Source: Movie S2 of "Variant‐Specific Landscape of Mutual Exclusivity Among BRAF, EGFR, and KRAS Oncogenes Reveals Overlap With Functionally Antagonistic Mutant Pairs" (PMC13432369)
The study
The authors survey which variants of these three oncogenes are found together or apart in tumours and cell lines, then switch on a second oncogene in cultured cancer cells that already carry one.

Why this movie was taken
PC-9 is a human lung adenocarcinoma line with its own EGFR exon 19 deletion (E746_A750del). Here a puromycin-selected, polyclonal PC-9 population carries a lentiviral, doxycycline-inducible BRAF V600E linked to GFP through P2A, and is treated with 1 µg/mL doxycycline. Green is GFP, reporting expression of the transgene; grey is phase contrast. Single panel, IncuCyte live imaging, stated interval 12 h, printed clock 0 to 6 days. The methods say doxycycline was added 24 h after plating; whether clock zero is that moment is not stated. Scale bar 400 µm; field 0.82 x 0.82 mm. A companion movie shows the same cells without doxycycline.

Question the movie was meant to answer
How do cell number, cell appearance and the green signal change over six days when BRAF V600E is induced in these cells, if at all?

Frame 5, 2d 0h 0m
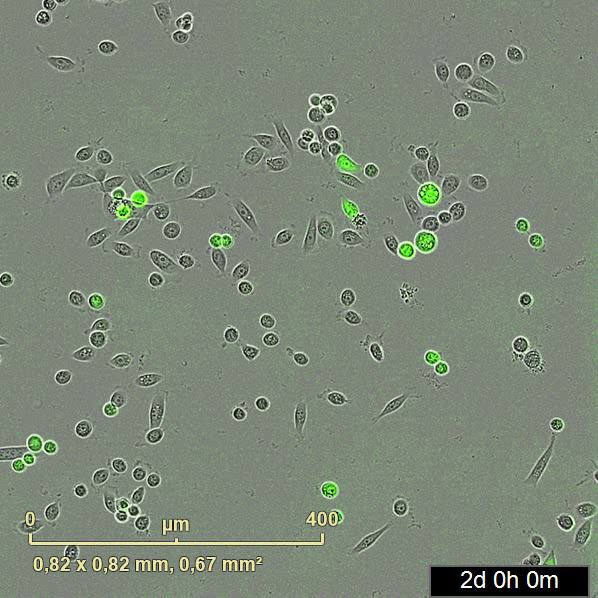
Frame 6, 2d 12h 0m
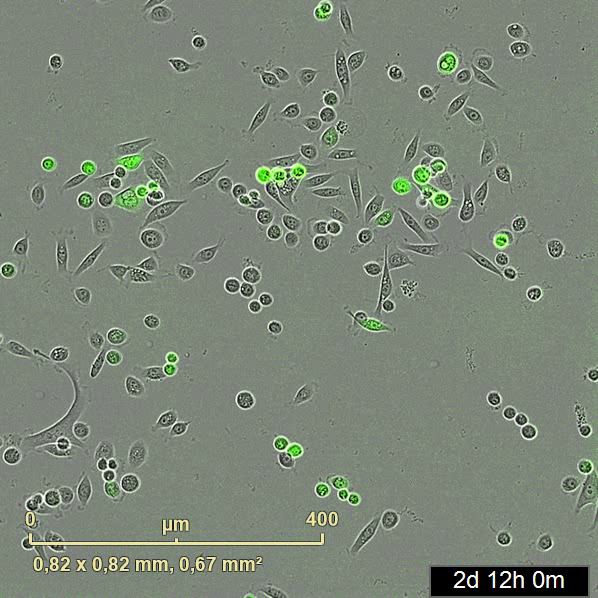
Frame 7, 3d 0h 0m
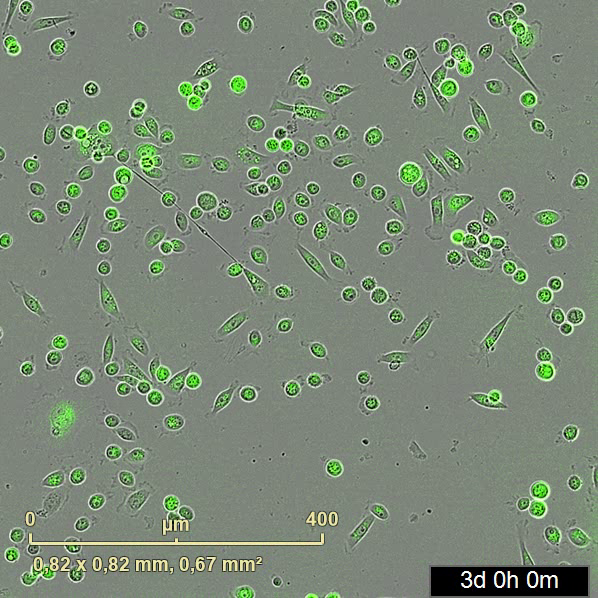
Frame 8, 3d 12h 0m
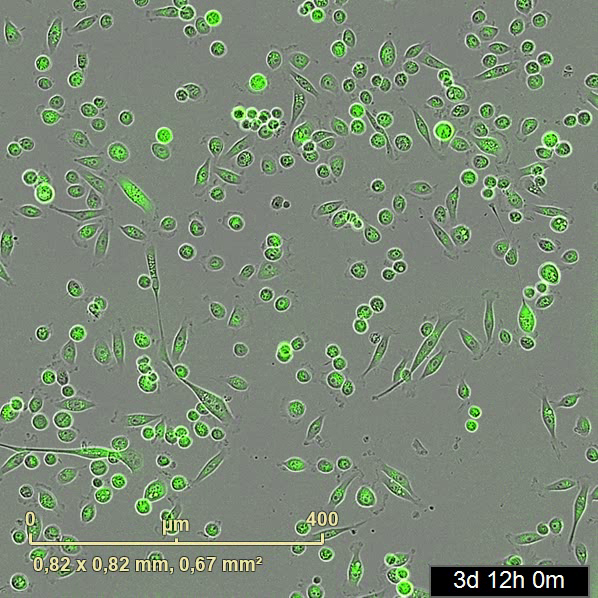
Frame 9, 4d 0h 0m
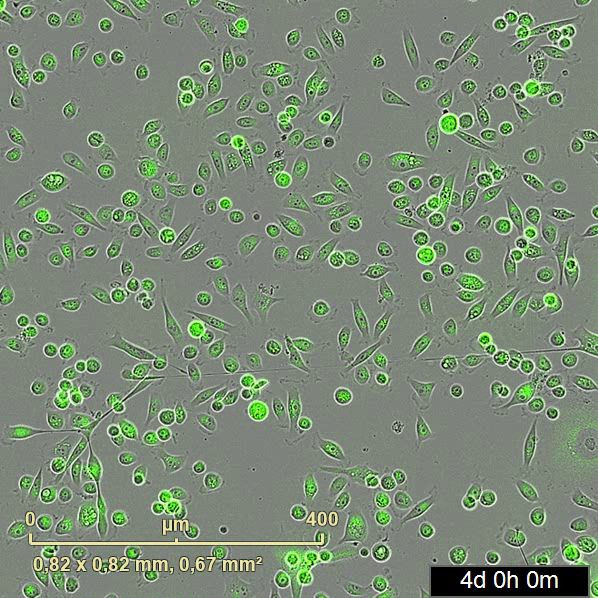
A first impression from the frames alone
GFP goes from about one cell in five to nearly all cells within one 12 h interval, 3 days after clock zero, and stays there. Seen: at 2.5 days most cells show no GFP above background. At 3 days nearly every cell has dim GFP and bright cells rise from about 13 to 40; both persist at 3.5 days. The empty background does not brighten and later looks cleaner. Known: doxycycline promoters usually respond within a day, and lentiviral clones differ in strength, so a near-synchronous late step is unexpected. Inference: fresh doxycycline, slow accumulation crossing a display threshold, a changed acquisition or background correction, or positive feedback between pathway activity and the promoter could each produce it. Whether most cells really express the transgene during the first three days decides how the growth data should be read.

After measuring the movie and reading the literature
Most cells light up in one late step
In one movie of drug-induced lung cancer cells, about 12 of 79 counted cells showed the green reporter at two and a half days on the printed clock and about 103 of 121 did twelve hours later; the paper's own plot has a similar jump in cells carrying only the reporter, so the cancer gene is probably not needed for it.

The cause of this step is untested: there are no raw intensities, acquisition records or medium-change logs, and the field could not be registered across it. The step itself is there. In Movie S2 about 12 of 79 objects exceed background at printed 2.5 days and about 103 of 121 at 3 days; the share is 93-96% from 3.5 to 5 days. The dim majority does not creep up first: its median stays at 0.3-0.4 display units from frame 2 to frame 6 and is 11.6 at frame 7. Empty background and noise hardly change at the step, and without doxycycline about 1 of 94 and 1 of 115 objects are positive in the same frames. A pure brightness gain therefore fits badly. A changed background subtraction is not excluded: S2 noise drifted over the first six frames and haze in both LS513 movies falls at frame 7.

Feedback from BRAF V600E onto the promoter is not needed. Fig. 5B shows relative GFP low to 36 h and higher at 48 h in 3 of 3 PC-9 lines, most in GFP-only. Fig. S4A shows a bright minority at 1 day and mostly green cells at 2 days, in the GFP-only line too. Fig. 5B plots intensity rather than the positive fraction, so that it is the same event is inferred. Medium and doxycycline renewal every 48 h is the simplest shared trigger, but I could not date it, and the induced LS513 movie, S4, shows no step, which speaks against a general effect.

The useful note is timing. At printed 48 h the movie has 15% positive objects, whereas flow cytometry after 48 h of doxycycline gives 83.9% and Fig. S4A is mostly green at 2 days. Positive objects exist at printed 12 h (6 of 40, against 0 of 37 without drug), so clock zero is probably not a day before induction. A stretched clock (8 h frames labelled 12 h), a different run, or different sensitivity could each explain this; none was tested.

Among other papers, the nearest I opened, PMC3556329, shows threshold-like induction for autoregulated all-in-one Tet vectors and early whole-population shifts for constitutive ones. PMC1884169 shows heterogeneity from integration site and silencing. Neither has a late shared step, but the source figure already plots a matching jump. Verdict: seen and real as a signal, probably not due to the oncogene, mostly already in the source paper. Raw GFP per cell with logs, with and without renewal at 48 h, would decide the cause.

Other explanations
These are not all mutually exclusive. 
1. Display, exposure or background-subtraction change at frame 7: about 20%. For: LS513 in Fig. 5B has a common jump at 60-72 h in 3 of 3 lines; S3 and S4 haze falls at frame 7 (p95 13.1 to 9.4 and 6.8 to 3.5); S2 noise and background drift over frames 1-6; the bright and dim percentiles both rise by about 12 units, as an additive change in cells would give. Against: S2 empty background and noise barely change at the step; a pure gain cannot lift the median 0.4 to 11.6 while the 90th percentile rises 1.7-fold; S1 cells do not move. 
2. Slow accumulation crossing a display threshold: about 25%. For: Fig. 5B keeps rising after the jump; flow shows a dim single peak; at frame 6 the background sits near its later floor, so clipping there is not excluded. Against: the median is flat over frames 2-6, with unclipped background noise to frame 5. 
3. Feedback from BRAF/ERK signalling onto the promoter: <5% as a necessary cause. Against: the jump is also in GFP-only cells. A modest contribution in V600E cells is untested; PC-9 also has its own EGFR-driven ERK activity. 
4. Autoregulated Tet loop: about 5%; known for autoregulated vectors. How rtTA is driven in this plasmid was not checked. 
5. Outgrowth of positive cells: excluded by 15% to 85% in one interval. 
6. Different field at frame 7: registration in S1/S2 unreliable (peak close to second peak), so not directly excluded; unlikely because all later measured frames stay high.

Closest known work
Nearest result: Fig. 5B of PMC13432369 itself (opened). Nearest other paper: PMC3556329 (opened, passages), all-in-one Tet vectors; with constitutive transactivator the whole population shifts from about 2 h after 1000 ng/ml doxycycline, while an autoregulated vector responds in threshold mode with cell-to-cell differences attributed to too little transactivator. Same: heterogeneous or threshold-like induction. Differs: no near-synchronous step of the majority days later. PMC1884169 (opened, passages): integration site and transactivator silencing make inducible GFP heterogeneous; differs: no late step. PMC3158098 and PMC3474840 (not opened, openings only). Left as new: only the per-object fraction and flat-then-step shape in the movie, and the timing mismatch with the figures.

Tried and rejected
First segmentation failed at high confluence, replaced in a check. Registration to detect plate removal or medium change: clear only in S4, with shifts at several intervals (largest 2-3 and 3-4), so no refresh could be dated. Background as a medium-change clock: S1 rises at frame 7, S2 does not, S3/S4 fall; inconclusive. Shape change with the step: median eccentricity 0.70 to 0.69, no population-level switch despite the impression in a check. A 24 h clock offset fits the step time of Fig. 5B but conflicts with 6 of 40 positive objects at frame 2. The 1.5-fold clock stretch rests on resemblance of stills (4 d figure panel and movie near 5.5-6 d) and was not tested by matching images. Four literature searches found no report of a synchronous late step.

